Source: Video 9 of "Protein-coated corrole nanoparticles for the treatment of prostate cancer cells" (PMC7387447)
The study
The authors make particles of a fluorescent, lipophilic gallium corrole, (2)Ga, coated with human serum albumin (HSA), and test how they interact with cultured human DU-145 prostate cancer cells. The preparation contains both nanoparticles and corrole bound to single albumin molecules.

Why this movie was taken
The two forms were separated by three rounds of centrifugation and tested separately. This movie uses the supernatant, the (2)Ga/HSA conjugates, at 10 µM corrole; a companion movie uses the pelleted nanoparticles. Live DU-145 cells were filmed on an IN Cell Analyzer 2000 (×20 objective) immediately after the addition. There is one greyscale panel showing the fluorescence of (2)Ga itself (for (2)Ga imaging the paper uses a CFP excitation filter and a CY3 emission filter); no other dye is mentioned. The corrole is added to the medium around the cells. The clock at upper left runs from 00:00 to 10:00 (min:s), 21 frames, about 30 s apart. No scale bar is visible.

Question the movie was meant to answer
When the corrole is supplied as the albumin-bound supernatant fraction, where is its fluorescence relative to the cells, and does this change over 10 min?

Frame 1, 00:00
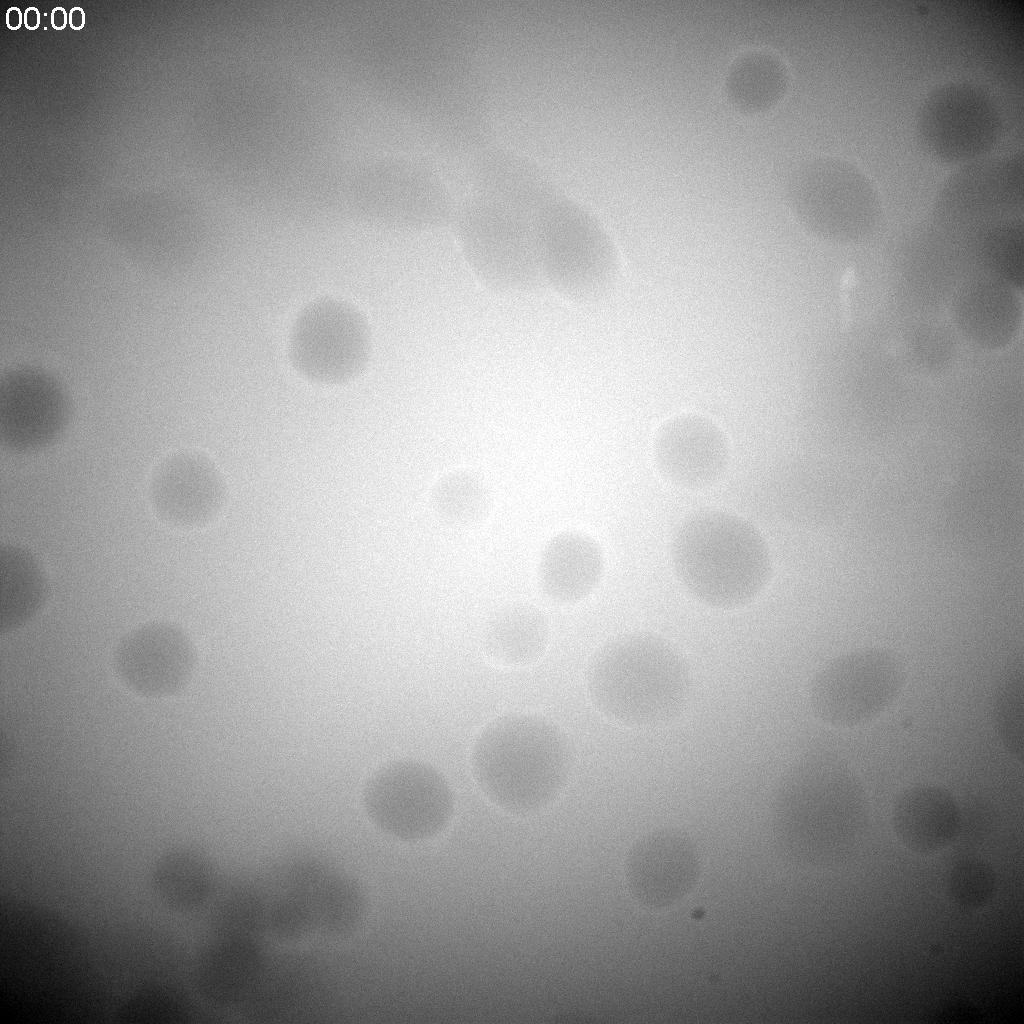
DU-145 prostate cancer cells sit in medium containing the gallium corrole (2)Ga bound to single albumin molecules. Each cell is enclosed by a plasma membrane that a protein as large as albumin cannot diffuse across, so in other cells albumin and its cargo enter mainly by endocytosis, over minutes to hours. The corrole has another possible route: it is lipophilic, so it could leave its albumin binding site, partition into the cell membrane and spread to internal membranes. Albumin binding works against this by holding the corrole in solution. The experiment asks which side wins over 10 minutes.

At the first time point the corrole is outside the cells. The medium fluoresces and nearly every cell is a darker silhouette, because its volume displaces labelled fluid. The cells are not black, probably because widefield imaging also collects light from medium above and below them, so a little early uptake cannot be ruled out. No cell shows a distinctly labelled membrane or bright internal spots; the faint pale rims are probably optical. Illumination falls off toward the field edges, so each cell must be judged against its adjacent medium. Most cells are smooth and round, some clumped or out of focus, suggesting that they are in suspension or barely attached, since DU-145 cells normally spread when adherent.

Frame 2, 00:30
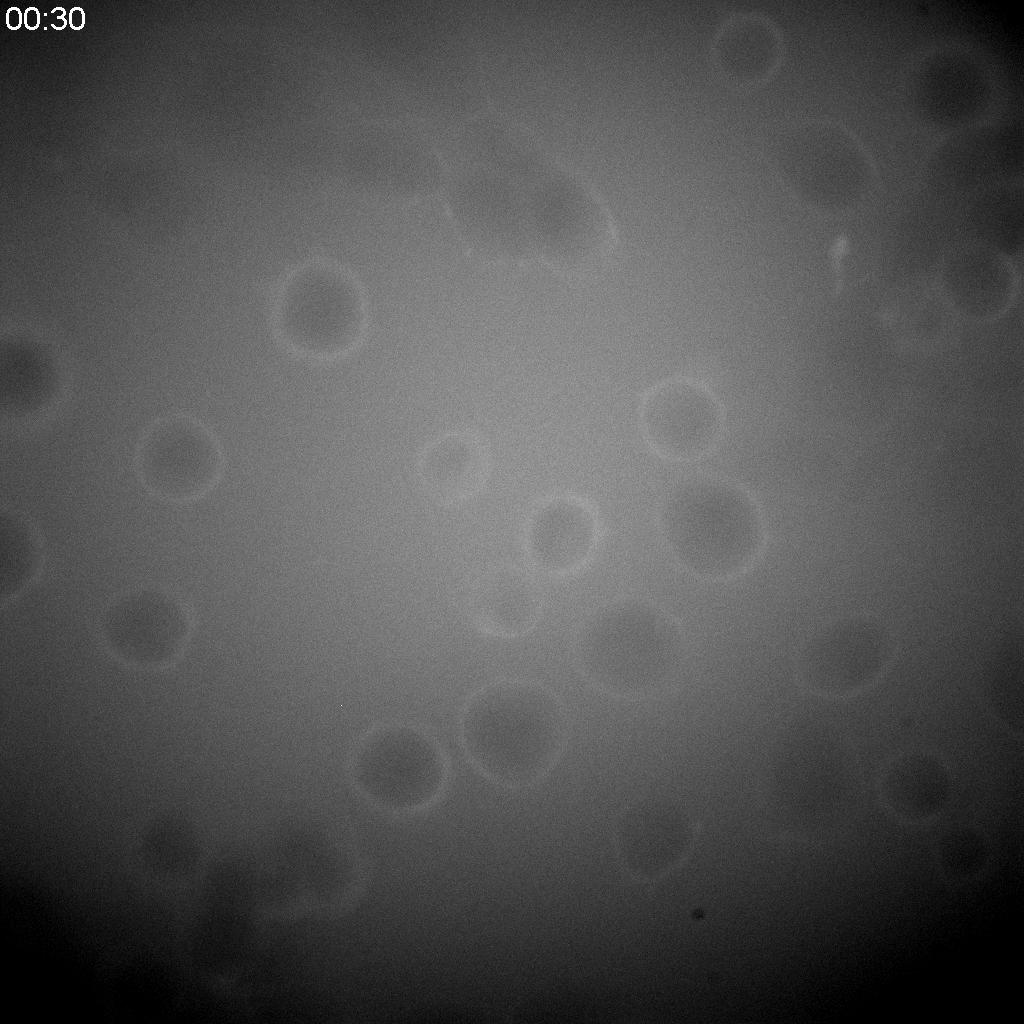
The corrole has probably begun to collect at the cell surface, and the interiors are already losing their darkness. Almost every in-focus DU-145 cell now has a continuous rim brighter than the adjacent medium. Most interiors are still darker than the medium, but the deficit has fallen from about 6% to about 2% of the local signal, more than the dimming of the medium would produce. A lipophilic molecule leaving albumin could partition into the plasma membrane within seconds, far faster than endocytosis would fill the cell; conjugates adsorbed to the surface would look the same, and labelled membrane above and below the focal plane would also lighten the interior. The rims are broad and the dark discs about as wide as before, so a change of focus could exaggerate them. The faint rims at 00:00, which I called optical, may have been the start of this. A small irregular cell at the right flank, dark at 00:00, already slightly outshines its medium.

The medium dims sharply across the whole field. Cells this sparse are unlikely to have removed so much corrole, so mixing of the fresh addition, bleaching or a change in exposure is more likely. The cells also shift together, by about a third of a diameter, which indicates flow or stage drift rather than migration. No internal organelles are labelled yet.

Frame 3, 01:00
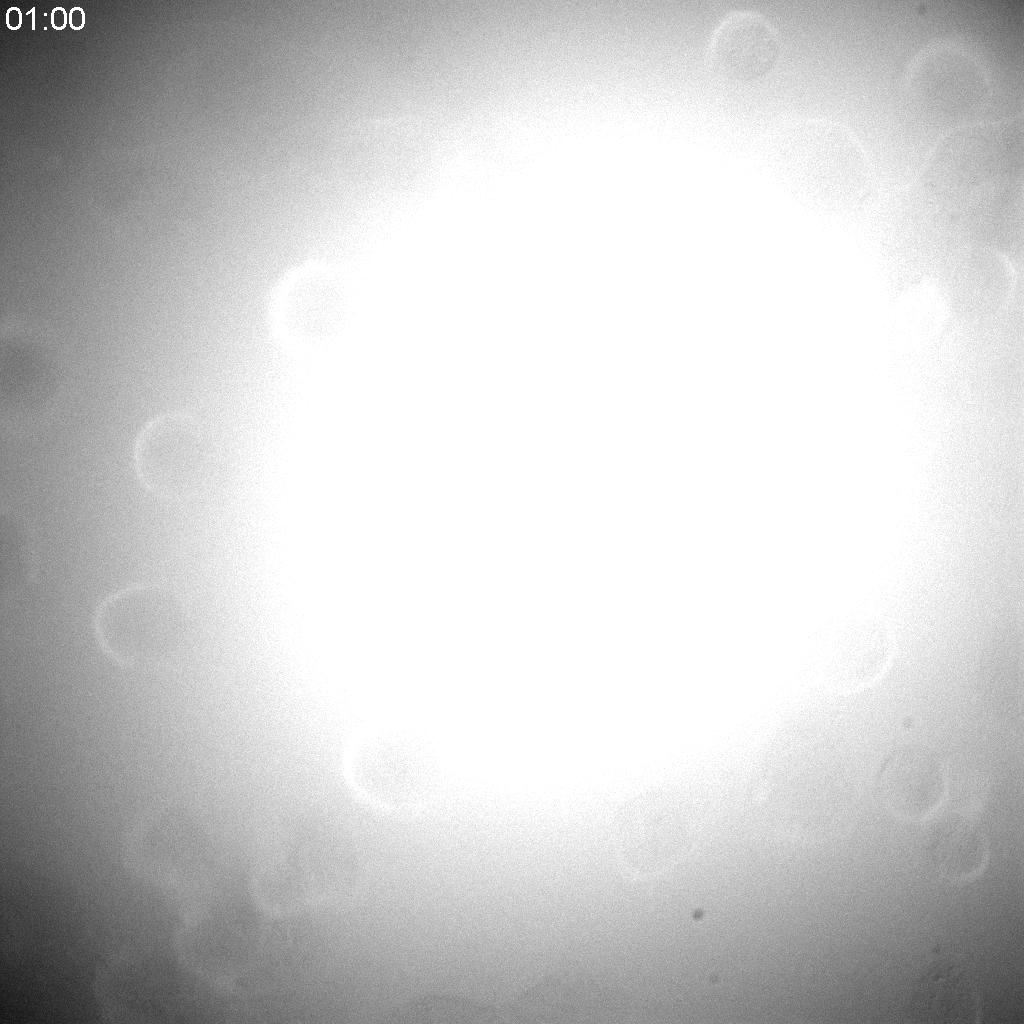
The corrole remains abundant in the medium, and this frame adds little on whether most cells have taken it up. Fluorescence rises across the whole field and saturates the centre, hiding the cells there. The cells cannot be its source, because medium far from them brightens too. Late mixing of the added conjugates could raise the signal, but the glow follows the illumination profile, so a change in exposure or lamp output is equally possible. This recovery makes bleaching an unlikely main cause of the earlier dimming.

The visible DU-145 cells contrast less with their surroundings; their interiors lie at or slightly below the level of the medium and show no labelled organelles. Out-of-focus light from medium above them, or some entry of corrole, could reduce the contrast. Many rims are now crescents on the side away from the field centre. Uniform membrane labelling should give full rings, but the steep glare probably hides the inner sides, so the crescents do not argue strongly against surface labelling. The exception is the small irregular cell among the right-hand cells: it was a dark silhouette at 00:00, slightly outshone its medium at 00:30 and now clearly does. It is probably a cell that takes up corrole early, perhaps because its membrane is damaged, rather than an aggregate from the preparation.

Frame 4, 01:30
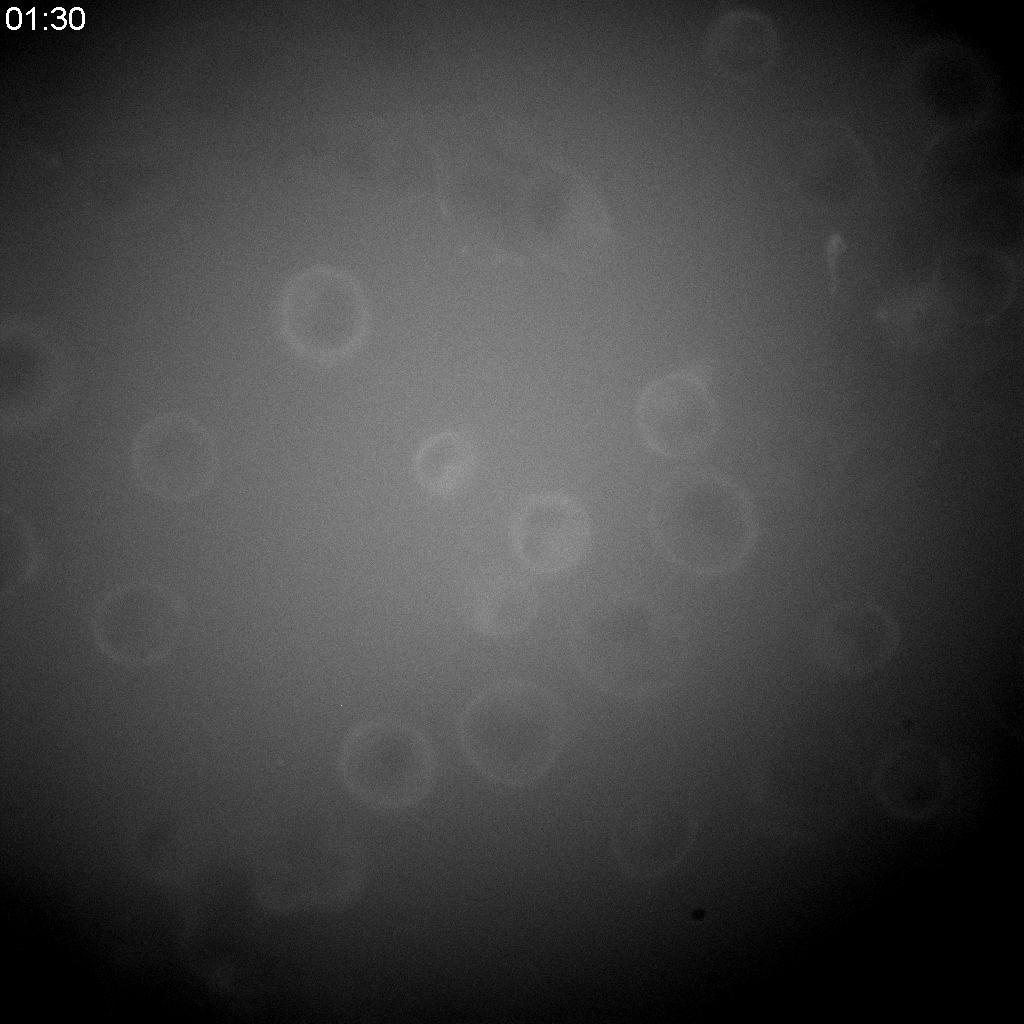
The corrole is probably concentrated at the surface of most DU-145 cells and is starting to register inside them. The rims of the in-focus cells are nearly complete. Partition into the plasma membrane or adsorption of the conjugates would both explain them, and focus may still broaden them.

Most interiors, clearly darker than the medium at 00:30, now lie close to its level, so the dark silhouettes have almost gone. Cells differ: the largest ones still have slightly darker centres, while the smaller cells near the field centre exceed the medium by a few percent, with a dimmer patch in two of them. Corrole has probably entered their cytoplasm, though out-of-focus surface signal could contribute. Small cells have more surface for their volume and would fill sooner by exchange across the membrane; membrane damage is another possibility. Saturation hid these cells at 01:00, so this frame cannot date any entry.

The medium dims again across the whole field. Such reversals are hard to explain by cellular uptake and favour a changing exposure or lamp output. Most cells keep roughly the same positions, but a few have moved a small fraction of a diameter relative to the others, so some are probably only loosely attached.

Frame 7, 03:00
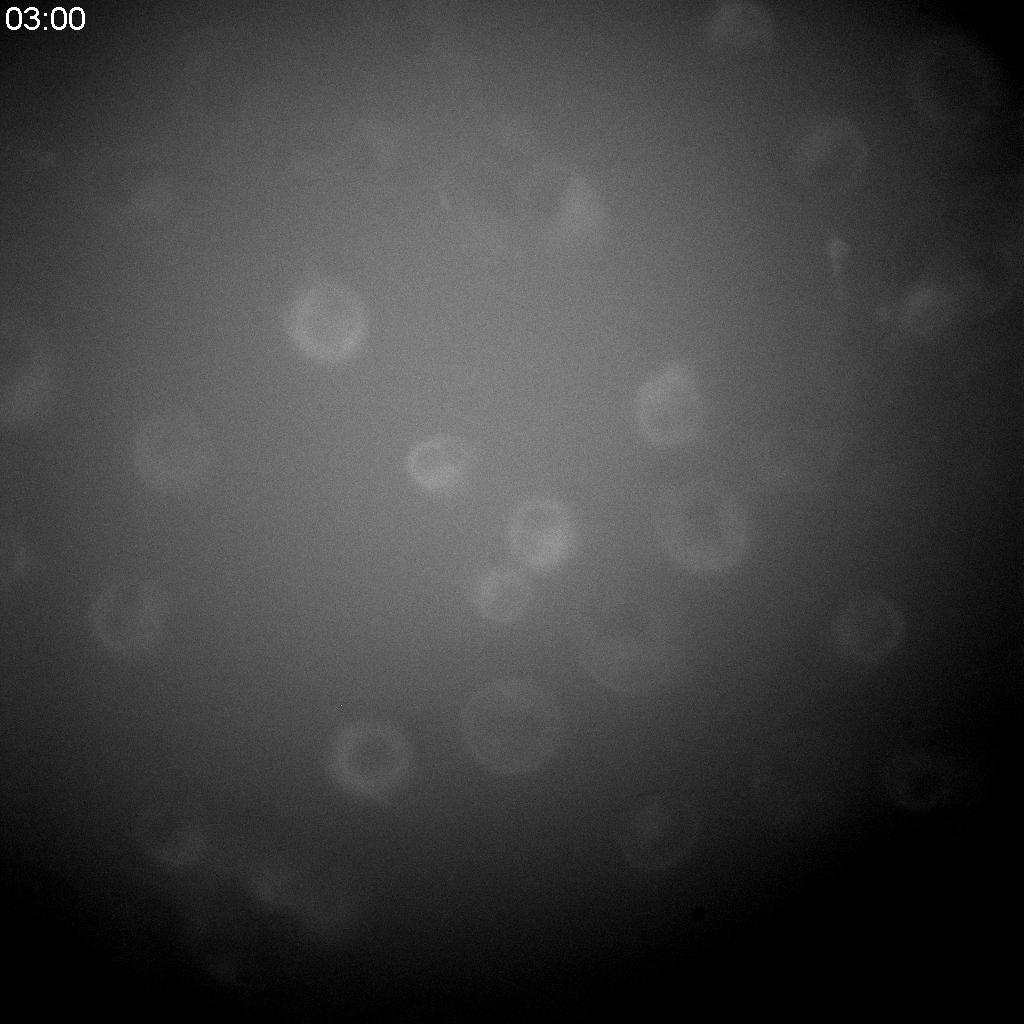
The corrole is probably moving from the surface into the DU-145 cells. At 01:30 most interiors lay near the level of the adjacent medium; now all the in-focus cells exceed it, typically by about 6%, and the large round cell left of the upper cluster has changed step by step from a dark disc with a bright rim to a nearly filled bright one. Because this contrast grows steadily while the medium dims and partly recovers, an exposure change cannot explain it. Most of the rise comes by 02:00, and it is already slowing.

Several cells show a broad band around a dimmer area, probably cytoplasmic membranes labelled around a less labelled nucleus. Diffuse filling within minutes, without distinct spots, suggests that corrole leaves albumin and spreads through membranes, though endocytosis into unresolved vesicles would look similar. Some discs also look narrower, so a focus shift toward labelled cell caps could exaggerate the filling.

The cells fill unequally, and some large ones lag, with centres only slightly above the medium. With so many brightening, membrane damage is not needed as the general explanation.

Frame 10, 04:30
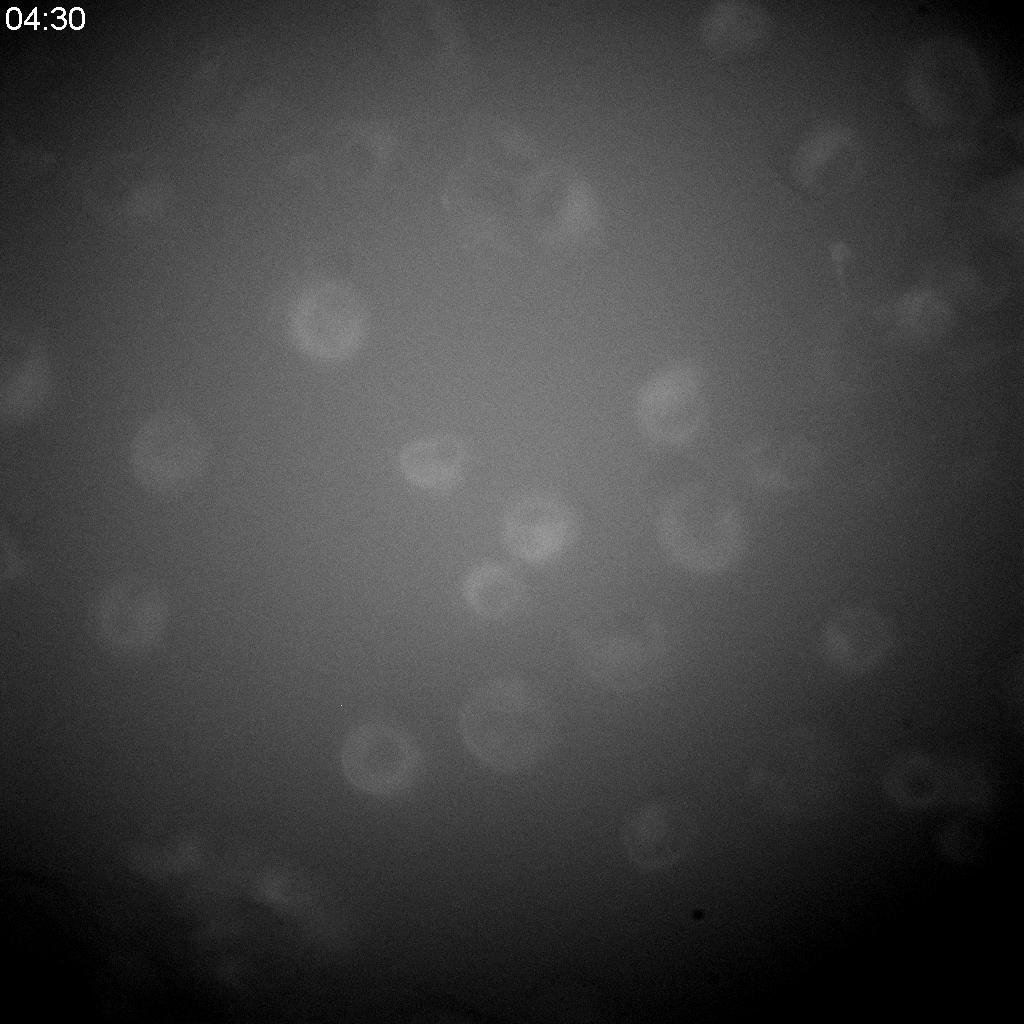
The corrole continues to spread from the surface into the DU-145 cells, but more slowly than before 03:00. The cells that lagged now catch up: the one at the right flank has gone from a thin ring to a mostly filled disc with a brighter patch on one side, and the two at the left flank have brighter interiors. The large round cell left of the upper cluster, already filled, barely changes, perhaps because its accessible membranes are nearing balance with the albumin-bound pool.

Sharp rims are giving way to broad bands around a smaller, often off-centre dim area. This supports labelled cytoplasmic membranes around a less labelled nucleus, although a large vacuole or a focus shift could look similar. Without resolved spots, the frames still cannot separate membrane partition from endocytosis.

The medium remains strongly fluorescent, so corrole persists outside. The clumped, blurred cells of the upper cluster and beside it, dark silhouettes in the first minute, now show one-sided bright patches. The medium there is fading rather than brightening, so they have probably gained corrole too, later than the single cells; settling into focus may add to their appearance. At other edges the medium brightens, so cells emerging there are weaker evidence of uptake.

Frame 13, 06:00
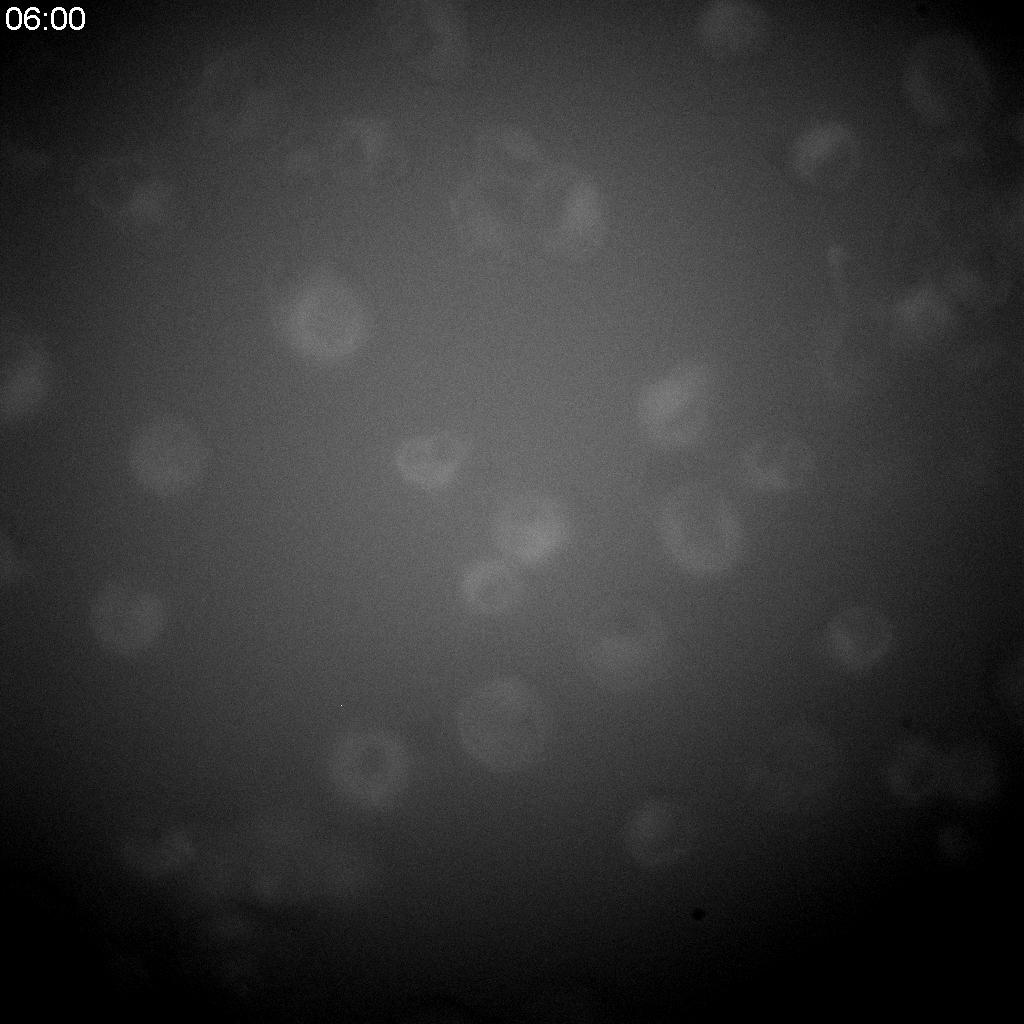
The DU-145 cells keep the corrole they have gained, and its distribution is now changing only slowly. The laggards continue to fill: the two left-flank cells have lost most of their dim centres and become nearly even discs brighter than the adjacent medium, though their soft edges mean a focus change could contribute. The large round cell left of the upper cluster again barely changes, which fits the near-balance suggested at 04:30.

Several other cells, including the large one right of the central pair and the ring-shaped one near the lower edge, keep a dim area inside a labelled band. Its persistence makes a real compartment more likely, probably a nucleus with little membrane to hold a lipophilic corrole, although a vacuole remains possible.

The medium dims gradually, and total light from the cells falls with it, but the extra light of the cells over the medium holds steady or rises slightly. Equal dimming of everything would have shrunk that excess, so the cells are gaining relative to the fluid: a little more uptake, or a medium that loses signal faster. Bleaching or changing exposure is likelier than depletion by so few cells. No distinct spots resolve the entry route.

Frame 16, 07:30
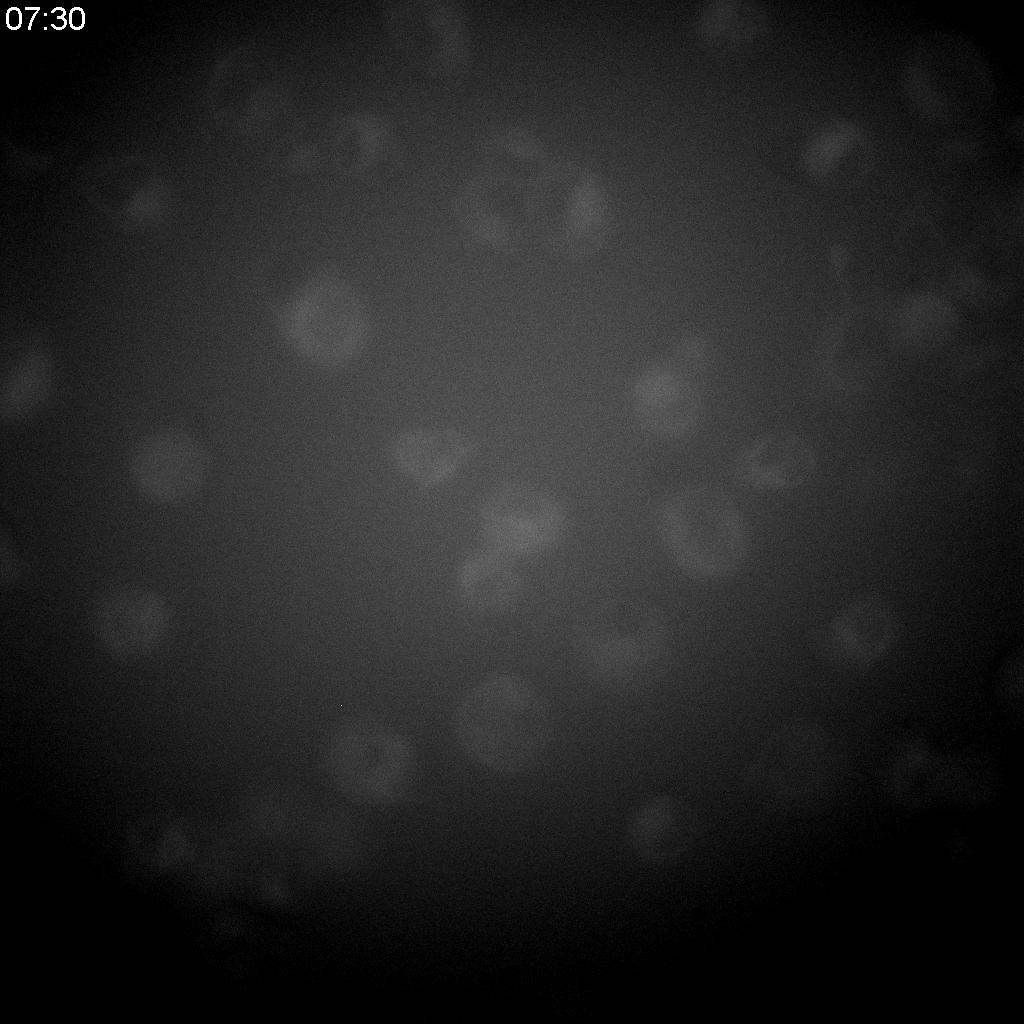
The DU-145 cells hold on to the corrole while the medium around them fades. The medium loses roughly a tenth of its light, yet the extra light of the cells over it stays almost unchanged, so their contrast with the fluid rises slightly, most clearly in the two left-flank cells. This is at most a small further uptake; a medium that bleaches faster than the cells would look the same. The large round cell left of the upper cluster barely changes in its excess, so near-balance between membranes and albumin-bound corrole remains possible but is not shown.

The large cell right of the central pair still has a labelled band around a dim interior, which supports a lasting compartment that holds little corrole. In the smaller cell of the central pair, the dim centre has blurred into a more even signal. Further spread inside is possible, but this cell also shifts and softens, so rolling or defocus may explain it.

A few cells move by different amounts, as expected of loosely attached cells. One above and right of the pair now appears as a rounded body with a small lobe. A bump on the same side was already present at 01:30, so this is probably a lasting bleb or an overlapping small cell that has become easier to see, rather than a new outgrowth.

